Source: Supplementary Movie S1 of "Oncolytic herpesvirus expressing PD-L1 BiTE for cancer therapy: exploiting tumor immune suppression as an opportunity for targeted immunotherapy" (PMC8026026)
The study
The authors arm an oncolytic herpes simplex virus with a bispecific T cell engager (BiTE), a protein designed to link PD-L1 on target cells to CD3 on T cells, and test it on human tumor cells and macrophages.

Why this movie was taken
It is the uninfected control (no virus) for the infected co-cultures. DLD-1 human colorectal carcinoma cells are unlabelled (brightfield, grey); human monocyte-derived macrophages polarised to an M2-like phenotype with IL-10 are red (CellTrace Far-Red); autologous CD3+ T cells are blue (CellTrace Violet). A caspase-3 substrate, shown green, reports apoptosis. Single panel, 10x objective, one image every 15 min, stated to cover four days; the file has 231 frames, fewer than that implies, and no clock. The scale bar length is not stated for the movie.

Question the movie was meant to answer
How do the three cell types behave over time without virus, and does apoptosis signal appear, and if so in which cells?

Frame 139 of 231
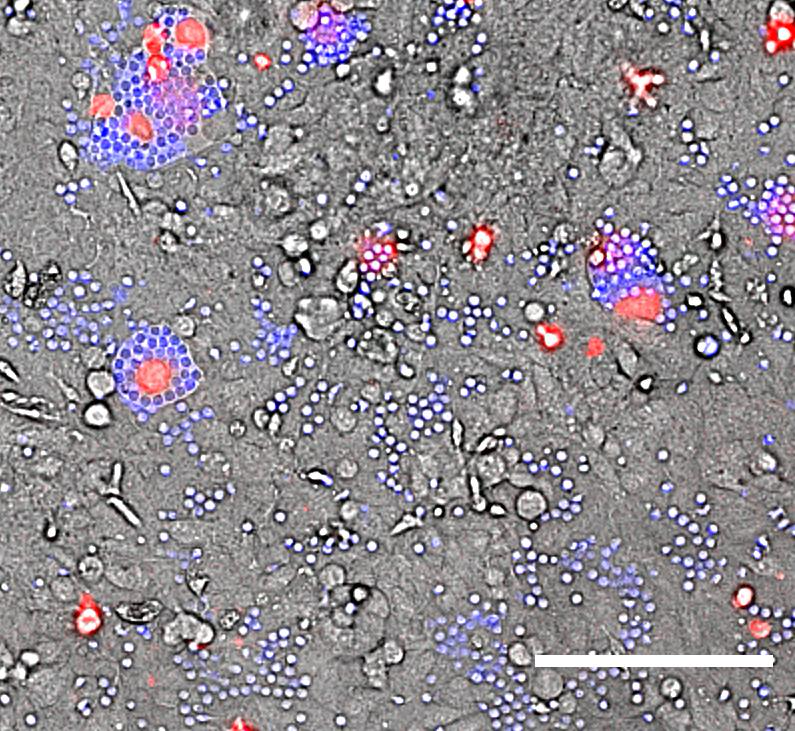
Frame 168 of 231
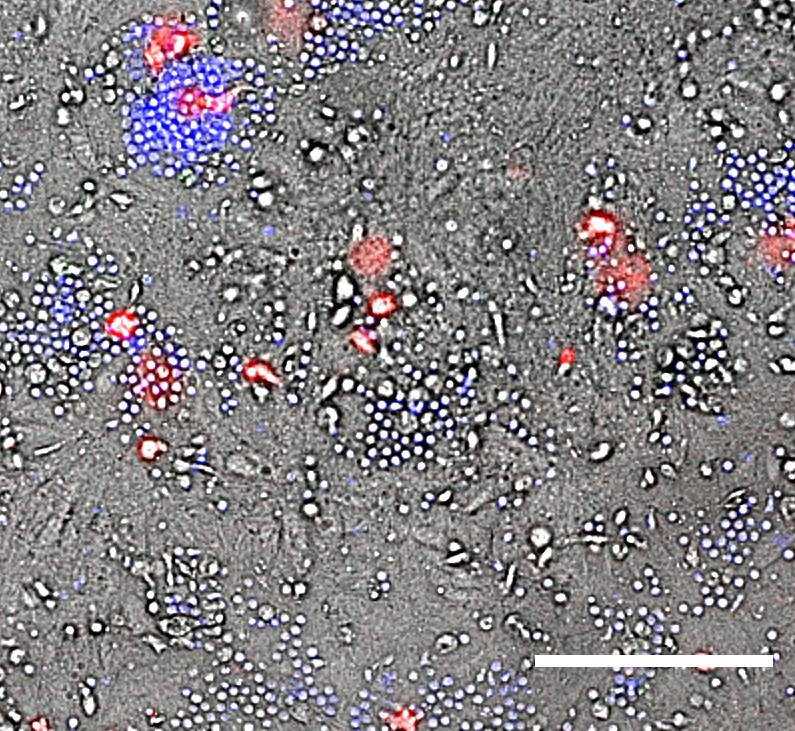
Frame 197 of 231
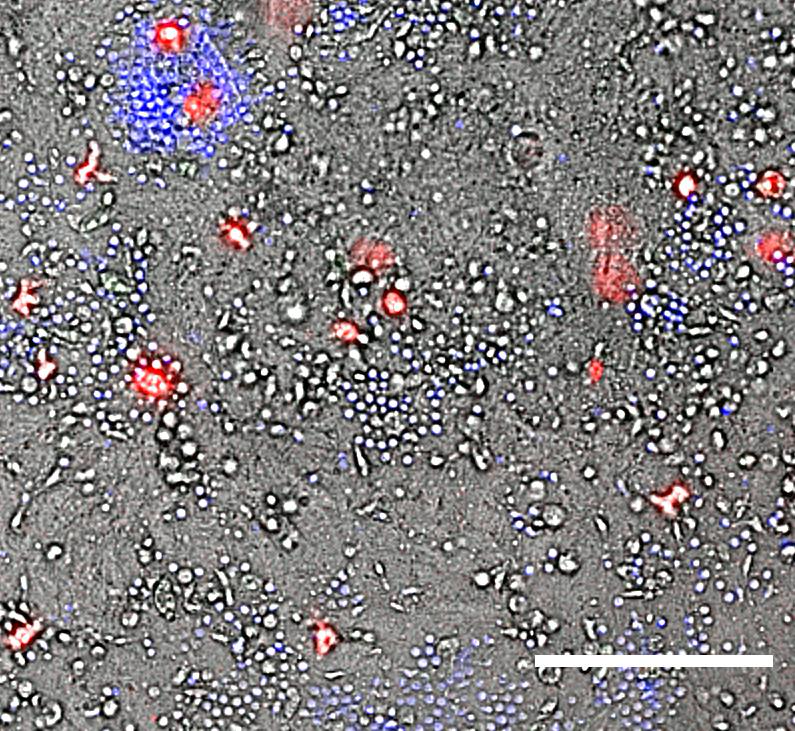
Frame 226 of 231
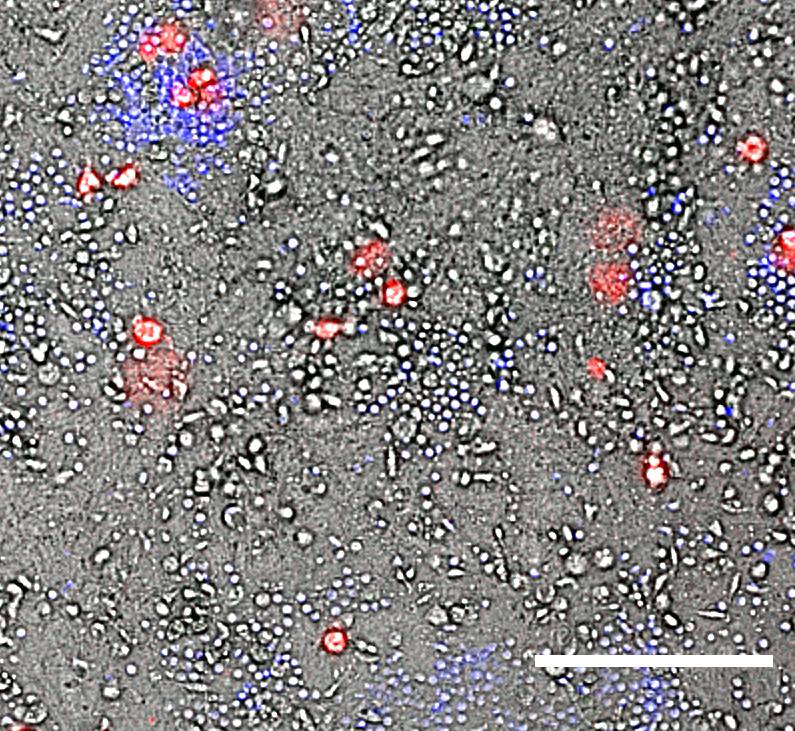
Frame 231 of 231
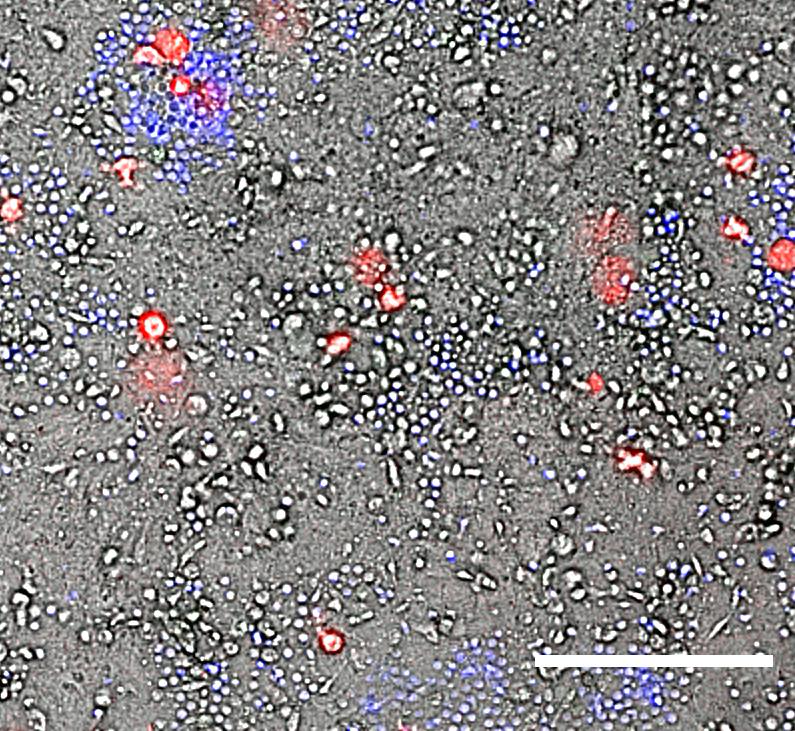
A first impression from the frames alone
Apparent Violet loss tracks T-cell depth or brightness, and a second label-retaining patch lies away from the island. Seen: cells that look dye-poor late are mostly highly refractile, with near-white centers, whereas Violet stays strong in darker or diffuse cells. The upper-left island is not unique: a low-contrast Violet patch near the lower edge is clear at frames 185-231, with no obvious macrophage over it. Inference: label retention may reflect being at a low, in-focus level (under a lamella, in a hole or under tumor cells), while a saturated brightfield image hides Violet in bright overlying cells. This offers an alternative to dilution by division and to a macrophage-specific quiescent niche, although true dilution could also occur.

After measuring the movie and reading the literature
White cells hide dye; dye signal also falls
In the virus-free movie the white centres of bright cells hide their blue dye, yet the unsaturated rims of such cells also show less blue with time, so display masking is real but does not account for all the apparent loss; the cause of the rest was not tested.

The reader proposed that late cells only seem to lose blue dye, because bright cells are saturated or lie at another height. What cannot be tested comes first: the movie is a merged image, so raw Violet, height and cell lineage are out of reach.

Masking is real. In rim-labelled round cells, blue in the centre drops from 36.9 (48 detections) to 4.7 (311 detections) as the centre whitens, while the rim changes little, 25.8 to 22.4. A white centre says nothing about dye.

It is not the whole story. At unsaturated rims, with the islands left out and centre brightness matched, 39 of 43 round cells carried label in frames 1 and 10, 149 of 201 at frame 139, and 119 of 324 at frame 231. Shape matters too. Among neighbouring pairs matched for brightness, 43 of 136 round but 20 of 136 elongated cells were labelled at frame 231; discordant pairs ran 31 to 8. At frame 139 the difference was not significant at that cut (12 to 5), and most round cells at frame 231 were unlabelled as well. Against this reading, brightness weighs as much as shape in joint regressions, so a height effect remains possible.

The lower-edge patch is real, but it grows, from 3.8 to 10.6 units. Its round cells were less often labelled than mid-field at frame 185 (19% of 21 against 46% of 342) and more often at frame 231 (60% of 20 against 34% of 327); red signal appears there late. 'Retention' is therefore not established. A second macrophage island lost its blue as its macrophage retracted and its cells scattered, while the upper-left island kept it: one event each.

Why rim dye falls is inferred. Division dilutes Violet, and the culture without tumour cells stays blue to day 4. But that culture also lacks the tumour layer; untreated T cells with macrophages show only about 1-2% CD25; control BiTEs gave no expansion with tumour cells at 48 h; detected round cells did not increase (397 to 388); no division was followed. I give division about 45%.

The paper does not discuss dye loss, though Figure 6D shows the island. The nearest opened work is PMC6446909, on dye dilution by flow cytometry. What remains is a caution: overlay colour is not dye content.

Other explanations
(a) Height or focus, with saturation, explains nearly all of it (the reader's version), ~20%. For: masking is real; brightness is an independent predictor in joint regressions; patch cells are less bright (225 v 238). Against: round cells of equal centre brightness fall from 39/43 to 119/324, and matched neighbours differ by shape. Brightness is only a proxy for height, so not excluded.
(b) Pale objects are mostly DLD-1 fragments, dead cells or debris, ~20%. For: 91 of 228 irregular objects at f1 were already unlabelled. Against: round unlabelled objects rise from 5/61 at f1 to 229/388 at f231, of the same median area as labelled ones (34 v 34 px at f231). Identity untested.
(c) Bleaching, leakage or display rescaling, ~10% as main cause; a uniform contribution is likely, since rim medians of round labelled cells also drift down. Against as sole cause: island signal rises to f160 while the field falls and matched neighbours differ.
(d) Macrophage-specific quiescent niche, ~5%. One of the two islands measured lost its blue (31.6 at f150 to 4.4 at f178) as its macrophage retracted and cells dispersed; the other kept it. One event each, so no rule follows.

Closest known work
PMC6446909 (opened) is nearest: CellTrace Violet falls with each division and meets the background of activated cells by division 7-8; microscopy is noted to have less dynamic range. Same: dye falls in cultured lymphocytes. Differs: B cells, flow cytometry, no overlay. PMC8026026 (source, opened): same data, dye not analysed. PMC3759284 (abstract only) and PMC11550966 (abstract only): flow-based dye dilution. Left as new: only the measurement that this particular overlay hides Violet in bright centres; additive saturation is general imaging knowledge.

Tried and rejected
Fixed-annulus blob detector: same trend but mixes in tumour texture. Log2 rim histograms for halving: none resolved; too coarse to count against division. Blue channel view: contaminated by brightfield. Frame sheets for divisions: none followed with confidence. My earlier statements that brightness hardly predicts rim dye, and that rising object counts support division, are withdrawn: joint regression gives brightness equal weight, and only bright objects were counted. Positive control: the rim measure finds label in 56 of 61 bright round cells at f1. Search for lymphocytes under macrophages: nothing close.

